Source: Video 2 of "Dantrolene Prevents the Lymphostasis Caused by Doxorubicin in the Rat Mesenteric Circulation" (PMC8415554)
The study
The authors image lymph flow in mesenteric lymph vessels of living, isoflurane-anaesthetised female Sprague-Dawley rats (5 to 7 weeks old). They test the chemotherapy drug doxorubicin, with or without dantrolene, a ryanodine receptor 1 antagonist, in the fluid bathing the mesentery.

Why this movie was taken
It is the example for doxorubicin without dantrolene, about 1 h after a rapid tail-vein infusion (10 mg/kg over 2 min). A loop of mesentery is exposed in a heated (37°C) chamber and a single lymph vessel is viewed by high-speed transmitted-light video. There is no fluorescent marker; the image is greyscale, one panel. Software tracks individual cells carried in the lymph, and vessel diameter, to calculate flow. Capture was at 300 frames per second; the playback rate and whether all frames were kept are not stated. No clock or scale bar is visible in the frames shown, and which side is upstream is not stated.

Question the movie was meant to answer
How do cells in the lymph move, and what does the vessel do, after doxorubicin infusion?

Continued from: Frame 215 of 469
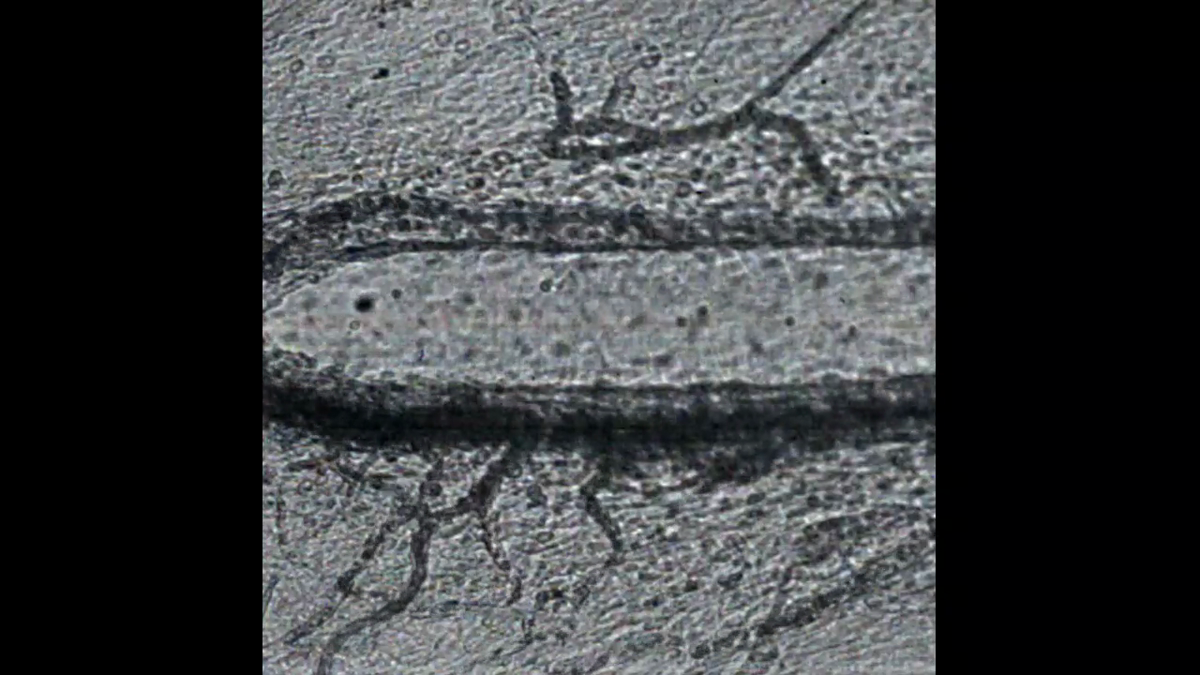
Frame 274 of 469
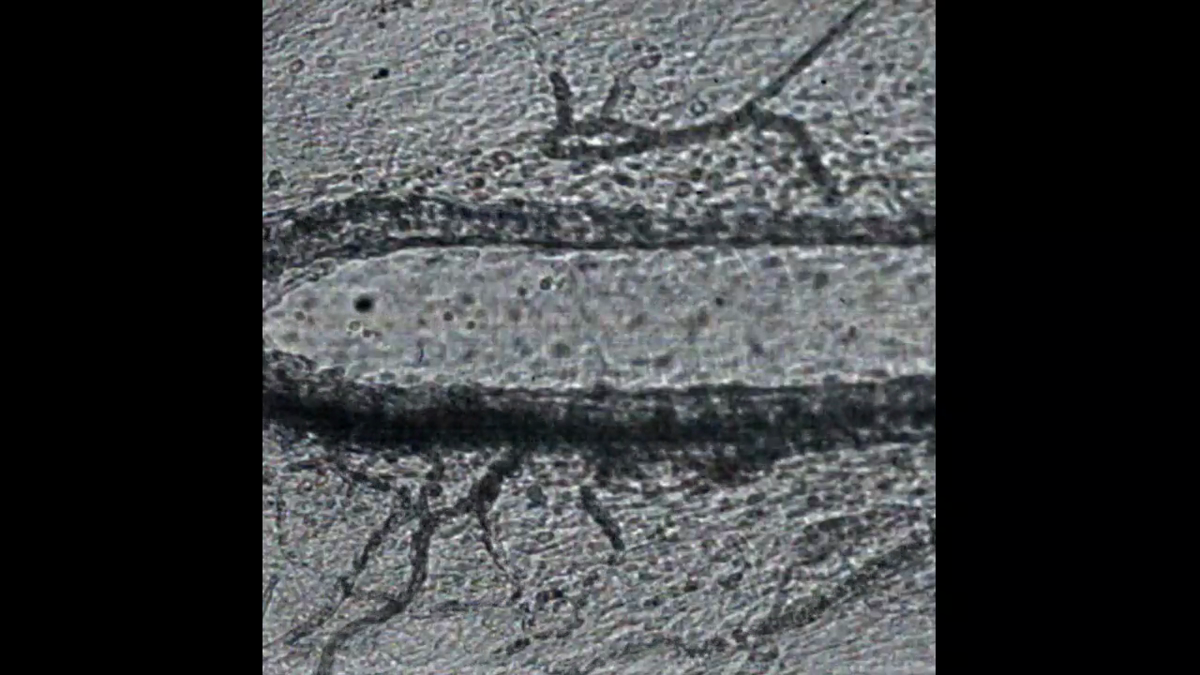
Lymph is still flowing away from the narrowed end, but its pace waxes and wanes while the vessel goes on filling. Cells start at under a tenth of a lumen width per frame, quicken to nearly a fifth at about frames 235 to 245, then slow until they barely move at about frames 261 to 271. A close pair and its neighbours slow together and none turns back. In the last two or three frames all of them pick up again.

The waist widens by a further 5 to 7% and the stretch beyond by about 3%, smoothly and with no new squeeze, so the local wall does not set these changes of pace. A neighbouring segment or a changing pressure ahead probably does: lymph nearly stalls when pressures along the vessel are almost level and moves again when something pushes from behind. The muscle remains slack between beats, with no visible tightening that would suggest mounting doxorubicin-induced tone.

Beneath the vessel, a capillary's dark column becomes separated from its parent by a paler stretch, consistent with intermittent red-cell entry.

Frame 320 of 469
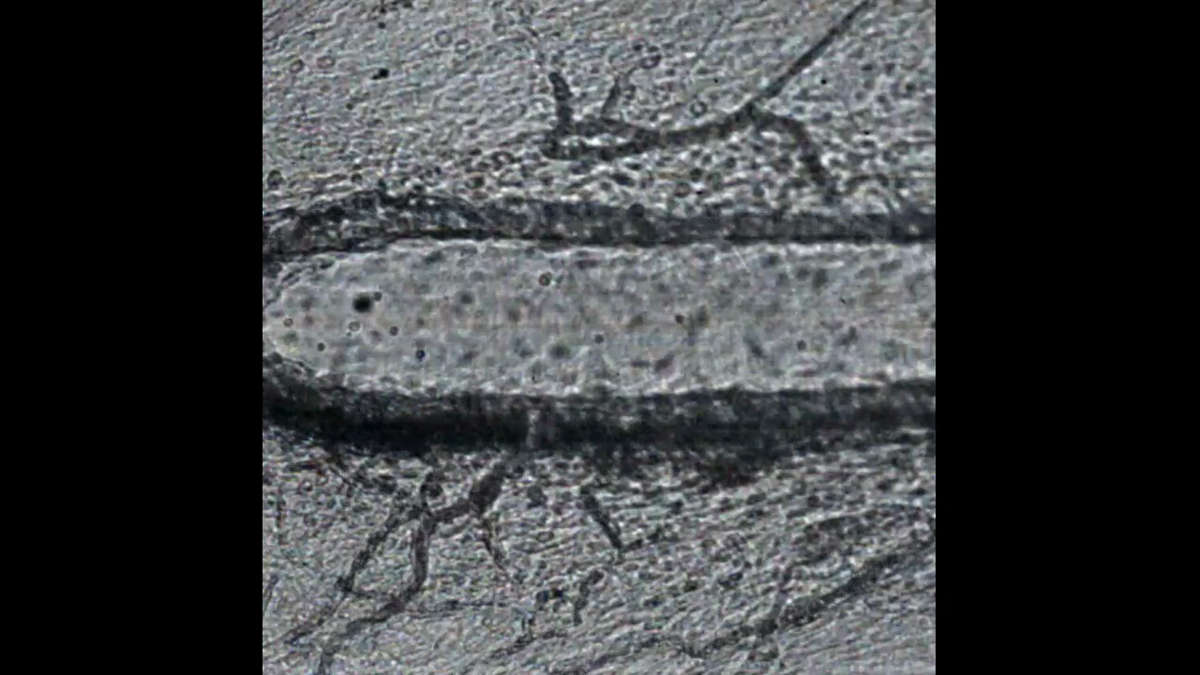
Lymph arrives in two strong pulses from behind, and the second visibly distends the vessel. Cells that had nearly stalled surge away from the narrowed end to more than a quarter of a lumen width per frame at about frames 275 to 280, then slow almost to rest by about 300. At frame 301 they surge abruptly again, to more than a third of a lumen width per frame, and then lose speed until the interval ends.

Within a few frames of the second surge, both walls bow outward together, adding about 5% to the waist and less farther along, with the narrowed end also giving way; the fixed dark body and tissue landmarks stay put. Flow rises before the wall moves, so incoming lymph, probably pushed by a contracting neighbour behind, stretches slack muscle. Over the whole interval mid-segment gains 8 to 9%. Doxorubicin has not left this region rigidly constricted. In lymphatic muscle generally, such stretch favours the next action potential, but no new squeeze has started.

Beneath the lymph vessel, a pale gap appears where a dark side branch meets the large blood vessel, probably plasma between groups of red cells.

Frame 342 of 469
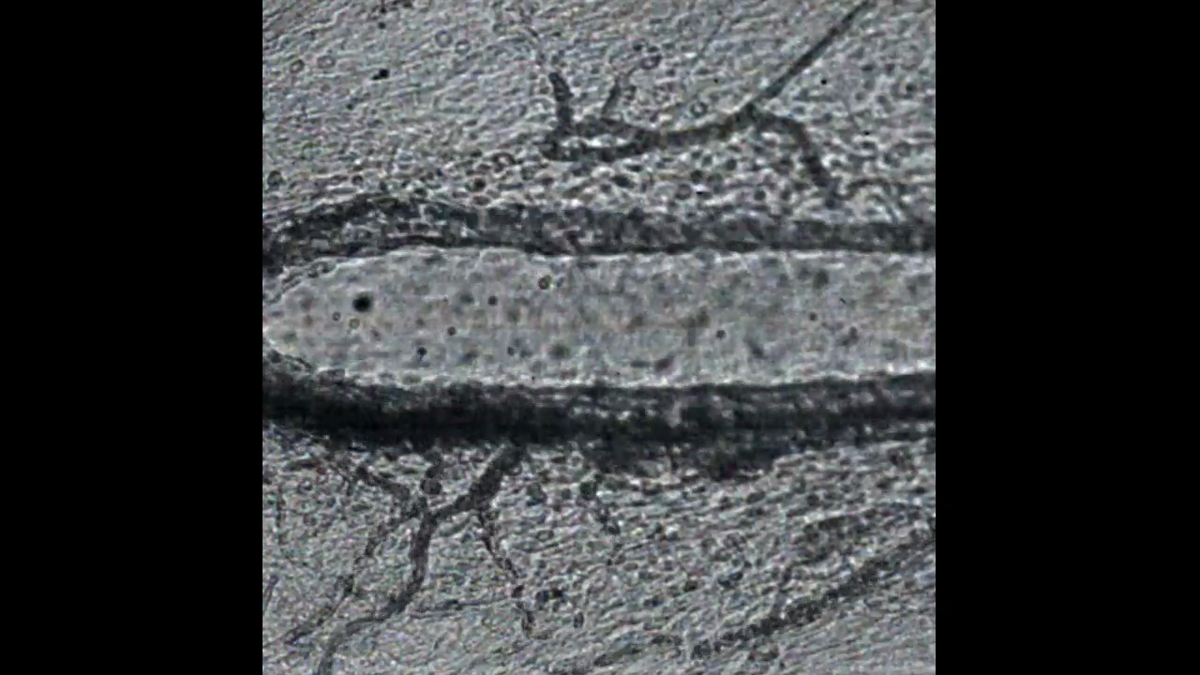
The lymph vessel begins its second squeeze, so muscle here still fires repeatedly after doxorubicin rather than settling into tone. Both walls hold until about frame 339, then close together, narrowing mid-lumen by roughly a tenth and drawing the ring-shaped cell and neighbouring blood vessels inward. The onsets lie about 256 frames apart, but this gives no beat rate while the timing is uncertain.

Lymph reverses first. Cells slow in short, uneven steps to a halt, slip back together by roughly an eighth of a lumen width over about four frames, then surge forward as the walls close. One cell is carried back out through the narrowed end, so that end is still open to backflow. The brief fall-back just before the first squeeze was probably the same phase, perhaps driven by a neighbouring segment contracting or relaxing. Cells near the narrowed end now advance least and a farther one about five times as far, again suggesting little inflow behind. Lymphatic valves can be open at rest and let some lymph back before closing (PMC6650476), so backflow may have shut a valve there, though no leaflets are visible.

Beneath, the side branch's dark column rejoins its parent, while another capillary pales, consistent with intermittent red-cell flow.

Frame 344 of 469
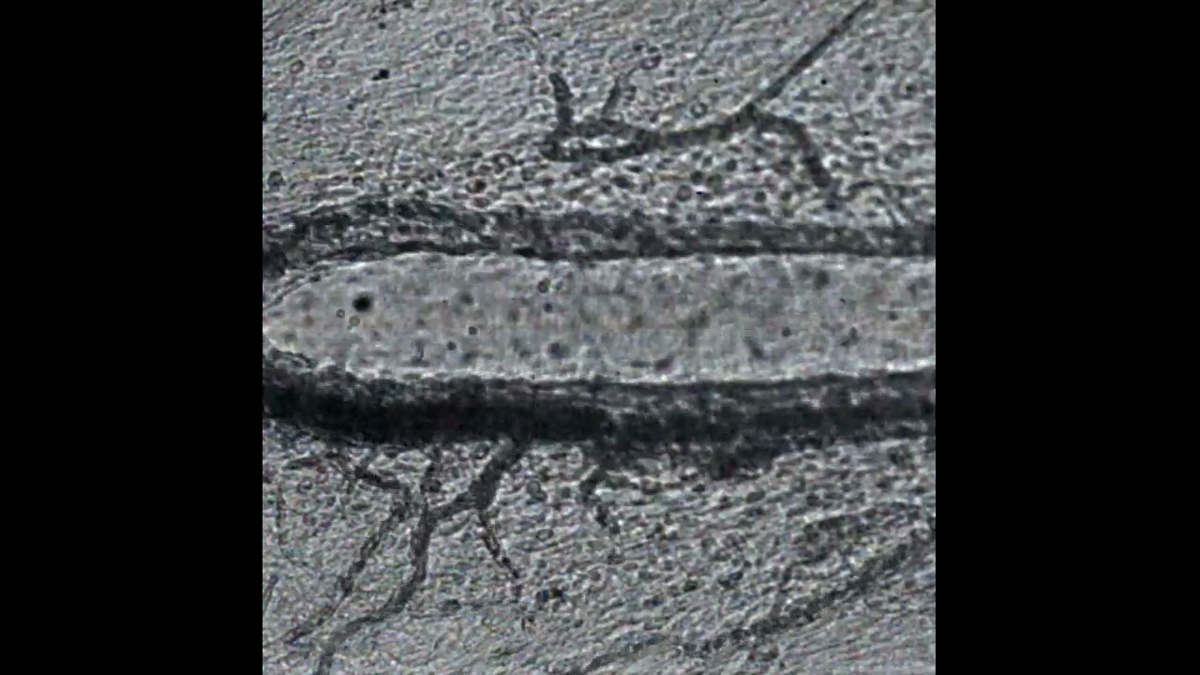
The second squeeze is in its early ejection phase, and wall shortening alone can roughly account for the lymph now moving. Both walls close a further 7 to 9% while the fixed dark body stays put. If the lumen stays about round, that removes some 15% of its volume, enough to produce the displacements seen. A cell beside the narrowed end barely advances, two farther in move about a fifth of a lumen width, and others beyond cover roughly two-fifths to half. No cell visibly enters or turns back, which supports a closed inlet, perhaps a valve. In the first beat, lymph poured in later, so this seal may also be temporary.

Most trackable cells take slightly longer second steps, suggesting that emptying is still gathering pace. A cell nearer the lower wall outpaces one ahead of it at mid-stream; they probably ride at different depths. The calcium-driven pump therefore begins this beat much like the last, after doxorubicin.

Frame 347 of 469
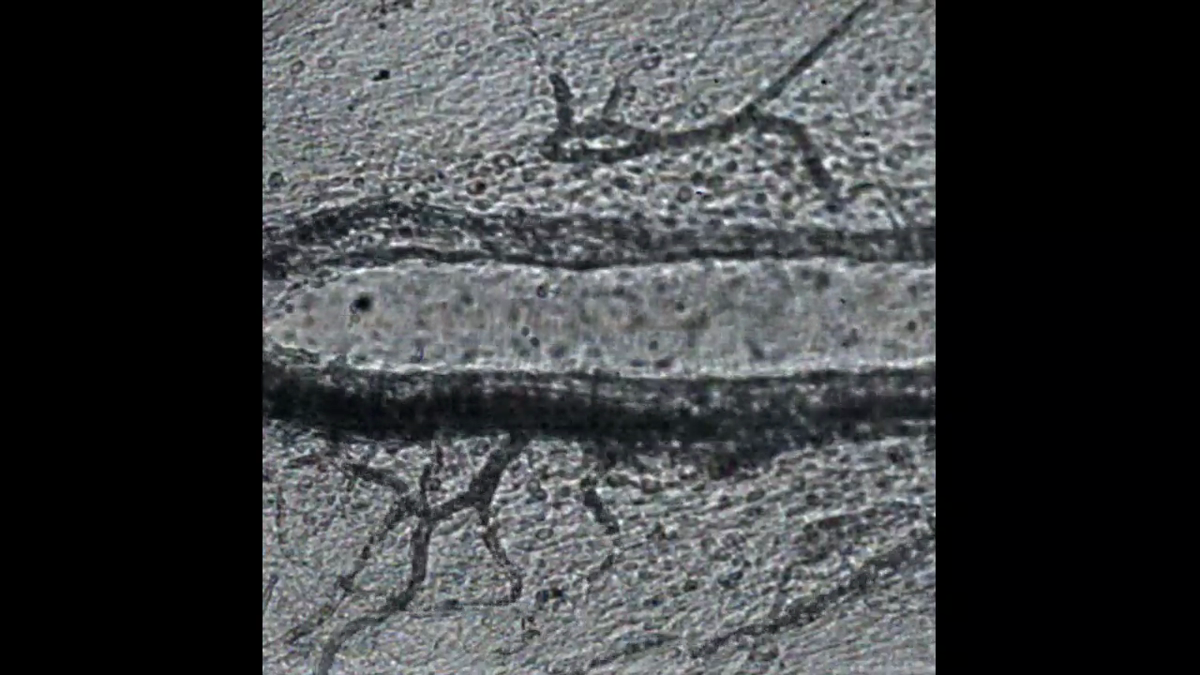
The second squeeze deepens, and lymph ejection is still speeding up. The lumen loses roughly an eighth of its width by fairly even inward steps of both walls, and the upper wall dips again at mid-segment, where the first beat formed its waist. That stretch probably shortens more or yields more easily.

A cell beside the fixed dark body creeps forward only about a tenth of a lumen width in total, no more than local wall closure would push it. Two farther in cover nearly half and about two-thirds, with their longest step last. One cell comes into view in the mouth of the narrowed end and moves less than a tenth of a lumen width, so any inflow is still slight and the inlet probably remains nearly shut.

The cell nearer the lower wall now overtakes its mid-stream neighbour, supporting different depths: the slower one probably rides closer to the front or back wall. In the tissue below, two capillary branches darken, probably as red cells enter.

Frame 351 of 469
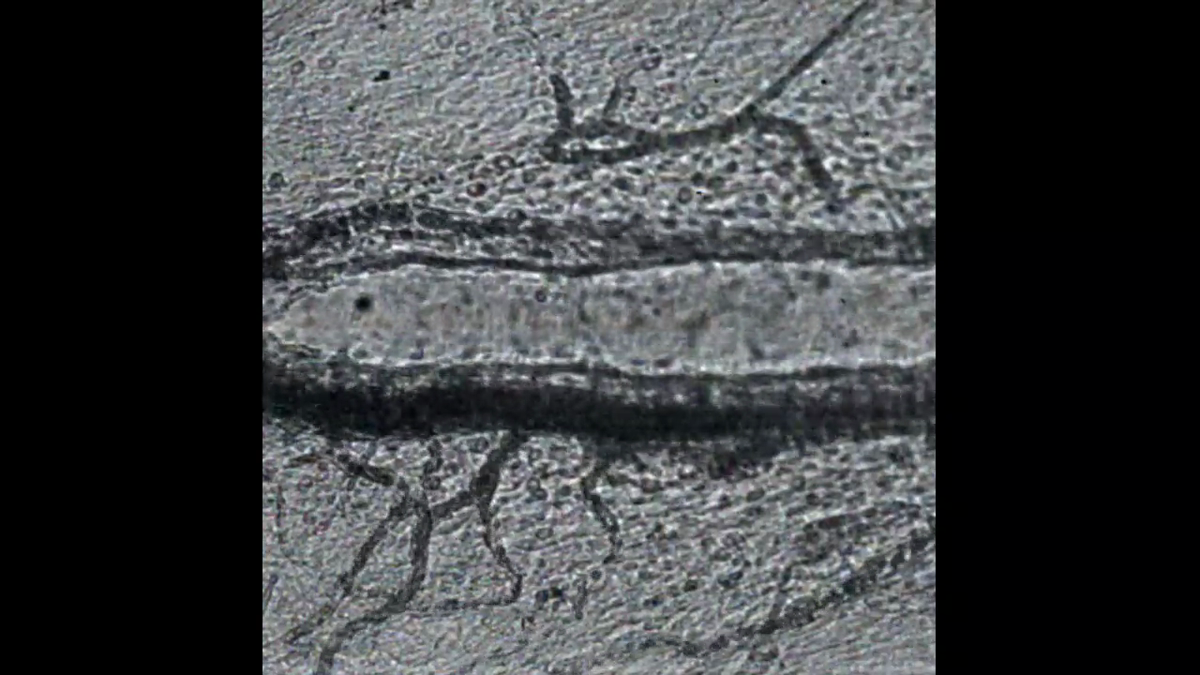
Lymph now pours into the segment from behind while its muscle is still shortening, repeating the late phase of the first beat. The change is abrupt: between frames 347 and 348 a cell beside the fixed dark body goes from creeping to about a third of a lumen width per frame, then lengthens its step to over half and about four-fifths before it can no longer be followed, and other cells appear behind it near the narrowed end. The lumen meanwhile loses only about 12 to 15% of its mid-segment width over all four frames, far too little to push that cell so fast.

The seal near the inlet, perhaps a valve, has therefore opened about eight frames into this squeeze, much as in the first. A contracting neighbour behind probably raised the pressure that opened it, so adjacent segments seem to fire close together after doxorubicin.

The waist deepens again, with less narrowing farther along, and the lower blood vessel follows the wall inward. Beneath it, a capillary's broken dark column becomes nearly continuous, probably as red cells fill it.

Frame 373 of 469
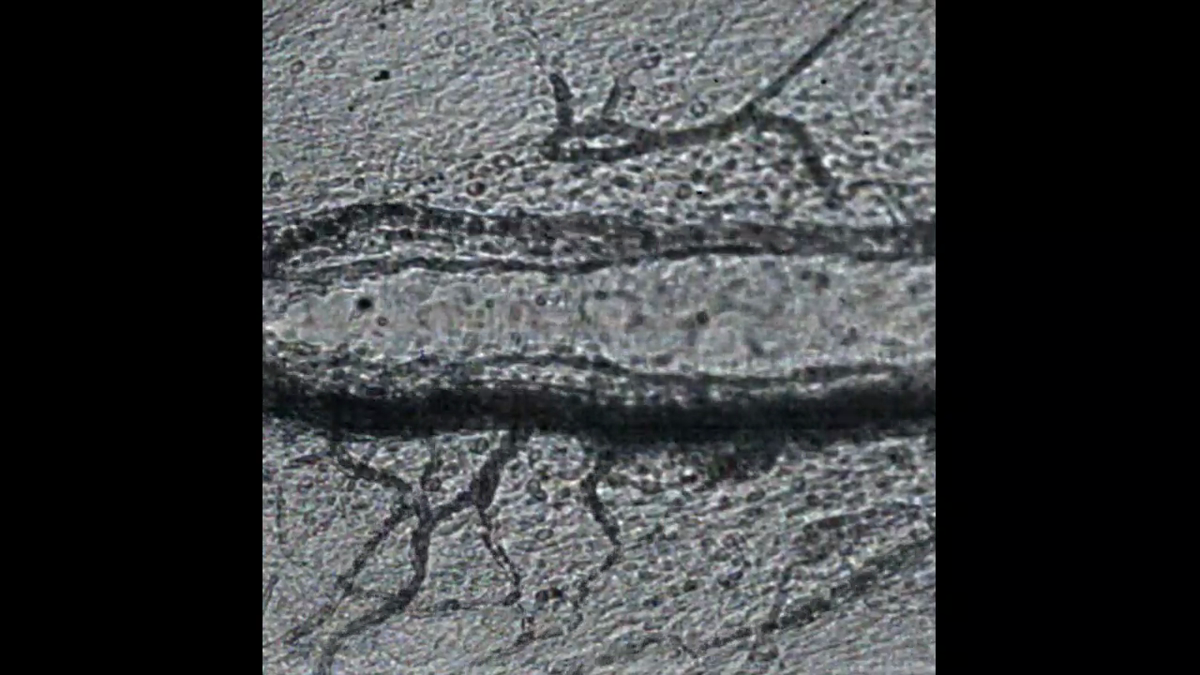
The segment is passing from ejection to refilling, but not all of its muscle is in the same phase. Near the waist and fixed dark body, the lumen narrows by a further tenth or more until about frame 362, when the waist is again about half its width before the beat, and then opens only slightly. Beyond the waist it reaches its own narrowest point about as early and reopens by 6 to 8%. Muscle there is probably already losing calcium while muscle at the waist still holds, repeating the first beat's order of relaxation. The delayed waist therefore need not mean doxorubicin-induced tone.

Lymph enters from the narrowed end throughout, with no reversal. As the far stretch reopens, cells there slow from over half a lumen width per frame to about a sixth at roughly frame 370, a lull like that of the first beat. Cells crossing the tight waist remain fast, at about half to one lumen width per frame, because the same flow must pass a smaller opening and part of it is stored ahead. The push from behind has eased but not ended.

Below, a capillary's dark column lengthens, consistent with red cells advancing.

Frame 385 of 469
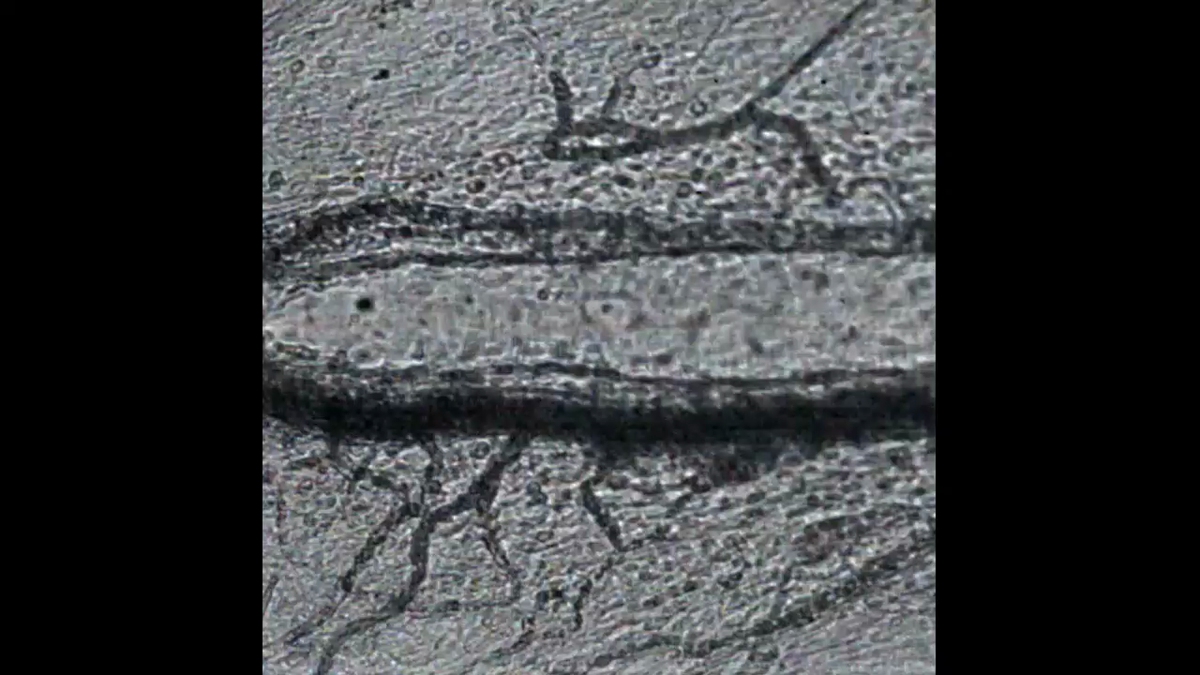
The waist muscle now lets go, so relaxation completes its spread through the segment after the second squeeze. The lumen there widens by roughly 11 to 16% in small steps, while the stretch beyond, which reopened earlier, gains about half as much. The ring-shaped cell and flanking blood vessels move outward with the walls. The same late-opening waist after both beats suggests a stable local difference in muscle timing or stiffness, and again argues against doxorubicin locking this region in tone. Some residual narrowing remains.

Lymph enters in a fresh surge from the narrowed end. Mid-stream cells probably cross the waist at more than a lumen width per frame, then slow to about half that in the wider stretch beyond, while one closer to the wall goes at less than half a width. None turns back. The walls open far too slowly to draw lymph in at that speed, so a renewed push from behind probably drives it.

Below, a dark column shifts along a capillary, probably moving red cells.

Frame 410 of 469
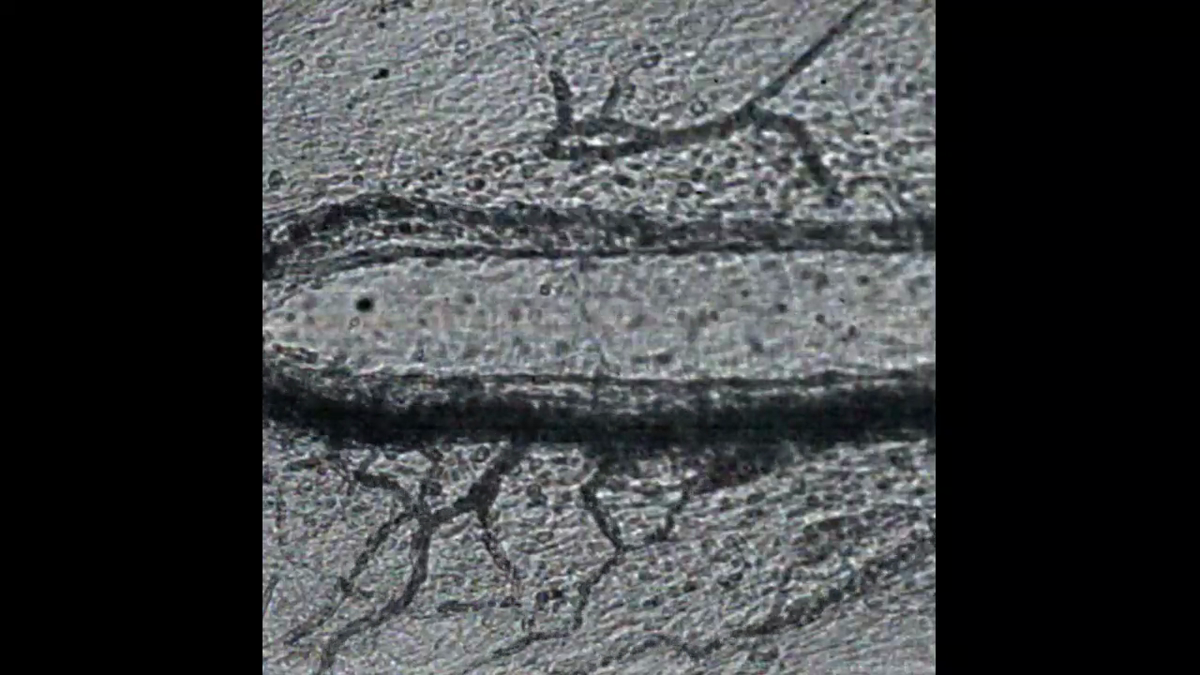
The segment is still refilling after its second squeeze, and its waist has become shallow. The lumen there widens by roughly 15%, at both walls and steadily through the interval though more slowly toward the end, while the stretch beyond stays nearly constant. Its muscle is probably still shedding tension, and mid-segment remains about a quarter narrower than before the beat, as it did at this stage of the first one, with no sign that doxorubicin leaves tone accumulating from one beat to the next.

Lymph keeps running in from the narrowed end without turning back. Mid-stream cells cover over half a lumen width per frame early on, and about a third by the end, with those nearer the wall slower. That pace far exceeds what the slow widening could draw in, so a pressure difference along the vessel, maintained from behind or ahead, probably carries the lymph through.

Below, a capillary loop darkens, pales briefly and then becomes nearly continuous with its parent, consistent with red cells entering in groups.

